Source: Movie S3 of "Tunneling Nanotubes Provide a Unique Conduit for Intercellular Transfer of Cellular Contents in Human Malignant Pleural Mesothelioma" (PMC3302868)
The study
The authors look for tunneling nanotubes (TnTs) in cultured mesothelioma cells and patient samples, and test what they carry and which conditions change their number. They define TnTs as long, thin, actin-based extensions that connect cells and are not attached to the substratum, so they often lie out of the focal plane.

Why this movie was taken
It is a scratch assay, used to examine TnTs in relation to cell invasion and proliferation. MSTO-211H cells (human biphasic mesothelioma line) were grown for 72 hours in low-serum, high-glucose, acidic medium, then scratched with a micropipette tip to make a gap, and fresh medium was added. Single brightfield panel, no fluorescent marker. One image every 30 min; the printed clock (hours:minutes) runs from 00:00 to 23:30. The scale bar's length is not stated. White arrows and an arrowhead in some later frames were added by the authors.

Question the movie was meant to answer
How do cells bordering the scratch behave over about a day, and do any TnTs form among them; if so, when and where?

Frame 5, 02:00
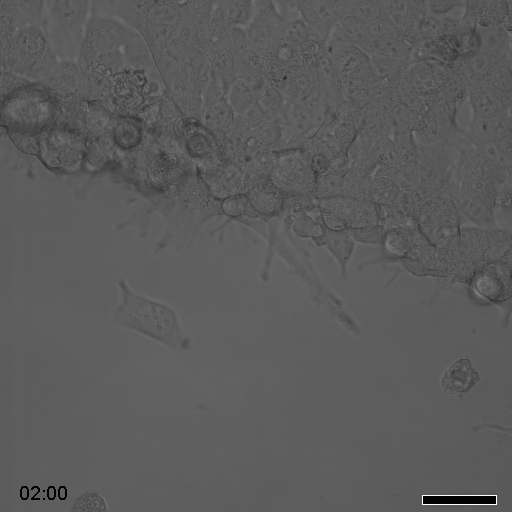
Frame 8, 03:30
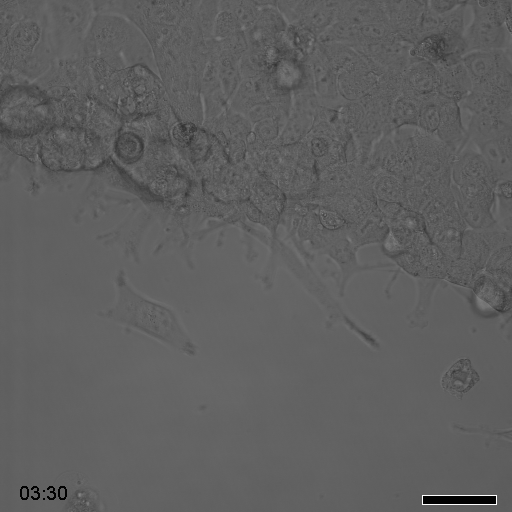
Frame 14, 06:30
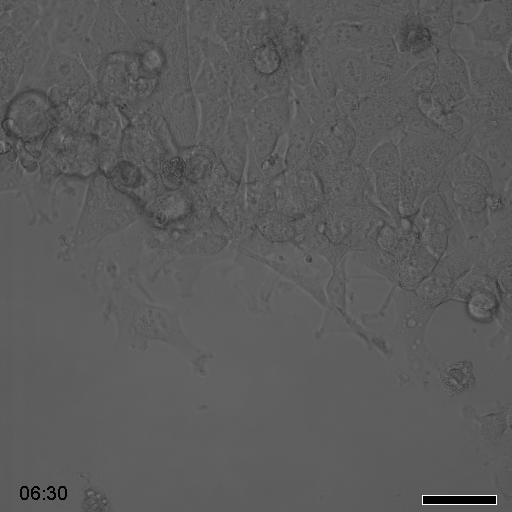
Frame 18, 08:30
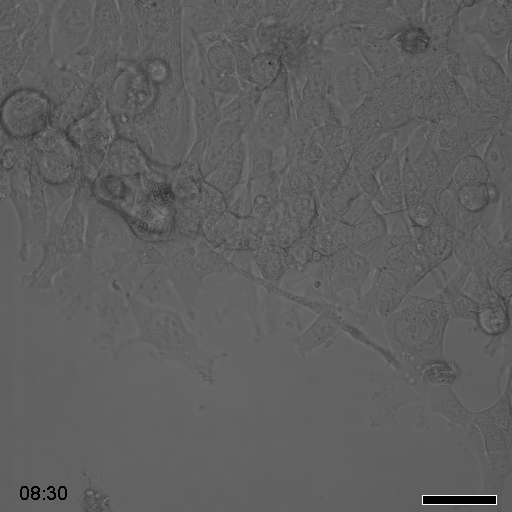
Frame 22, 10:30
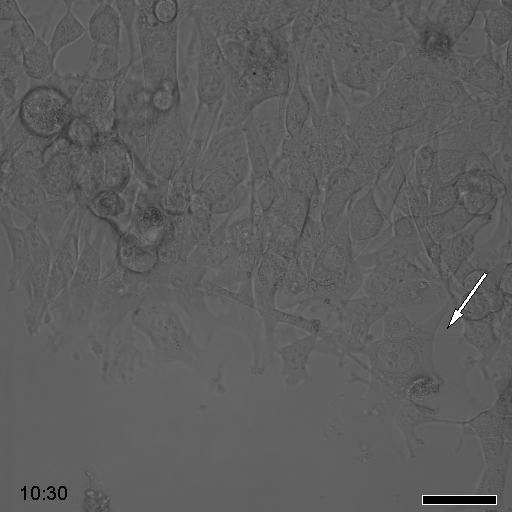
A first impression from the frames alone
A ring-within-ring body persists for many hours, then becomes a dense core inside an expanding clear sphere: a possible cell-in-cell structure. Seen: a target-like round body is visible from the first hours and moves with the cluster. From about 18:00 it is a granular, off-centre core in a clear thin-walled sphere that keeps enlarging to the end. Established: carcinoma cells can enter or be engulfed by neighbours (entosis or cannibalism), leaving a cell inside a vacuole. Inference: the early concentric rings followed by a core in a clear space fit an internalised cell dying in a vacuole. Ballooning of one dying cell around a condensed remnant would also fit, and a tall round cell can show rings by focus alone.

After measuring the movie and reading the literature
Dying cells sit inside growing clear bubbles
In one field of scratched mesothelioma cells, five shrunken cell bodies lie in clear round spaces, and in the two that could be measured the space grew for six to seven hours; neighbours enclosing dying cells is the likeliest cause, but the movie cannot show whether one cell or two are involved.

The claim that needs most care comes first: the movie has no membrane or DNA marker and no depth series, so it cannot show that two cells are nested. The one indirect test available, a host nucleus pushed into a crescent, was negative in 5 of 5 bodies.

What is seen is solid but narrow. A round body in the heaped scratch rim is followed from frames 2-3 as concentric rings, then as a core with a crescent, and from about 16:30-17:30 as a granular core in a smooth sphere. At frame 8 the ring score exceeds all 80 random placements, though at several other frames it does not, and focus may shape the rings. The sphere then grows from 17.5 to 22.5 px in six hours while the core stays against its wall. Sharpness steps once, at frames 32-34, and has no upward trend afterwards, so focus does not explain the growth.

It is not unique. Five such bodies are present. Growth was measured in two; the second went from 16.5 to 23.5 px in seven hours. Two more appear to grow by eye, and one widens and then stops. In a post hoc census, none of seven other sites with dead-looking material held a lasting sphere; one of them, seen to die, made only transient blebs.

I judge a dying or dead cell in a neighbour's swelling vacuole most likely, at about 60%. The main support is apparent living cytoplasm around the second sphere, with a beaded rim; this holds clearly for one body of five. Against it, the second body already had an eccentric outline of roughly similar size hours earlier, so neither uptake nor the birth of its sphere was captured, and some sphere-less remnants also touch the sheet. One cell ballooning around its condensed remains, about 33%, stays open. Entosis in particular, the first reader's suggestion, is untested: no live entry is seen.

The three other movies opened cannot test this. The source paper uses the assay for nanotubes only, and none of six figures viewed shows it. The nearest paper opened shows entosis in attached carcinoma monolayers over a similar time, and a review states that the inner cell shrinks as the vacuole enlarges. What may be new is only the mesothelioma line and the scratch border. A new case of a known kind, if it is cell-in-cell at all; modest interest.

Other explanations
Ballooning of a single dying cell around its condensed remains: about 33%. For: the outline already around body 2 early on; core pinned to the wall; core only slightly larger than neighbouring nuclei by eye; a free dying cell does make clear blebs. Against: those blebs vanish in about 2 h, 0 of 7 other dead-looking sites hold a lasting sphere, and apparent host cytoplasm surrounds body 2. Untested without dyes.
Focus or optics as the whole cause: about 4%. Sharpness steps once at frames 32-34, then has no upward trend while R grows. Likely contributes to the early rings.
Gaps or osmotic vacuoles in living cells: about 3% for bodies 1 and 2. Gaps explain polygonal spaces such as (150,70). A shared response to fresh medium may add fluid; untested.

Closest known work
Nearest: PMC5624876 (opened, passages): time-lapse of entosis in attached A431 and MCF7 monolayers; inner cell in a large entotic vacuole, shrinking in stages of about 1, 7, 3, 3 and >24 h. Same: attached carcinoma culture, shrinking core, time scale. Differs: two cells proven by electron microscopy, host nucleus crescent-shaped (not seen here). What is left as new: only the line (human biphasic mesothelioma) and the scratch border, if it is cell-in-cell at all.
PMC10907354 (opened, passages): review; in stage two the cell shrinks and the vacuole enlarges.
PMC7822940 (opened, passages): inner cells die by entotic or apoptotic death with vacuole acidification; fluorescent, not mesothelioma.
PMC4631112 (opened, passages): frequent internalised cells in a canine biphasic mesothelioma effusion; fixed smears.
PMC5505699, PMC11599563 (abstract openings only): mitotic entosis; delayed vacuoles in hypotonic medium.
The search for MSTO-211H with entosis or engulfment returned no such report; 9 searches are not proof of absence.

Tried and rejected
My first account of body 2 (a corpse lands on a spread cell and is then taken up) was withdrawn: an outline was already present hours earlier. Gradient-only core fits were unstable (14 to 7.5 px) and volume ratios built on them were dropped. Automatic fits for bodies 3 and 4 found wrong contours. The flat-area focus curve failed once and was rerun; the scale-bar measurement was not rerun. Polygonal clear areas were rejected as spheres.

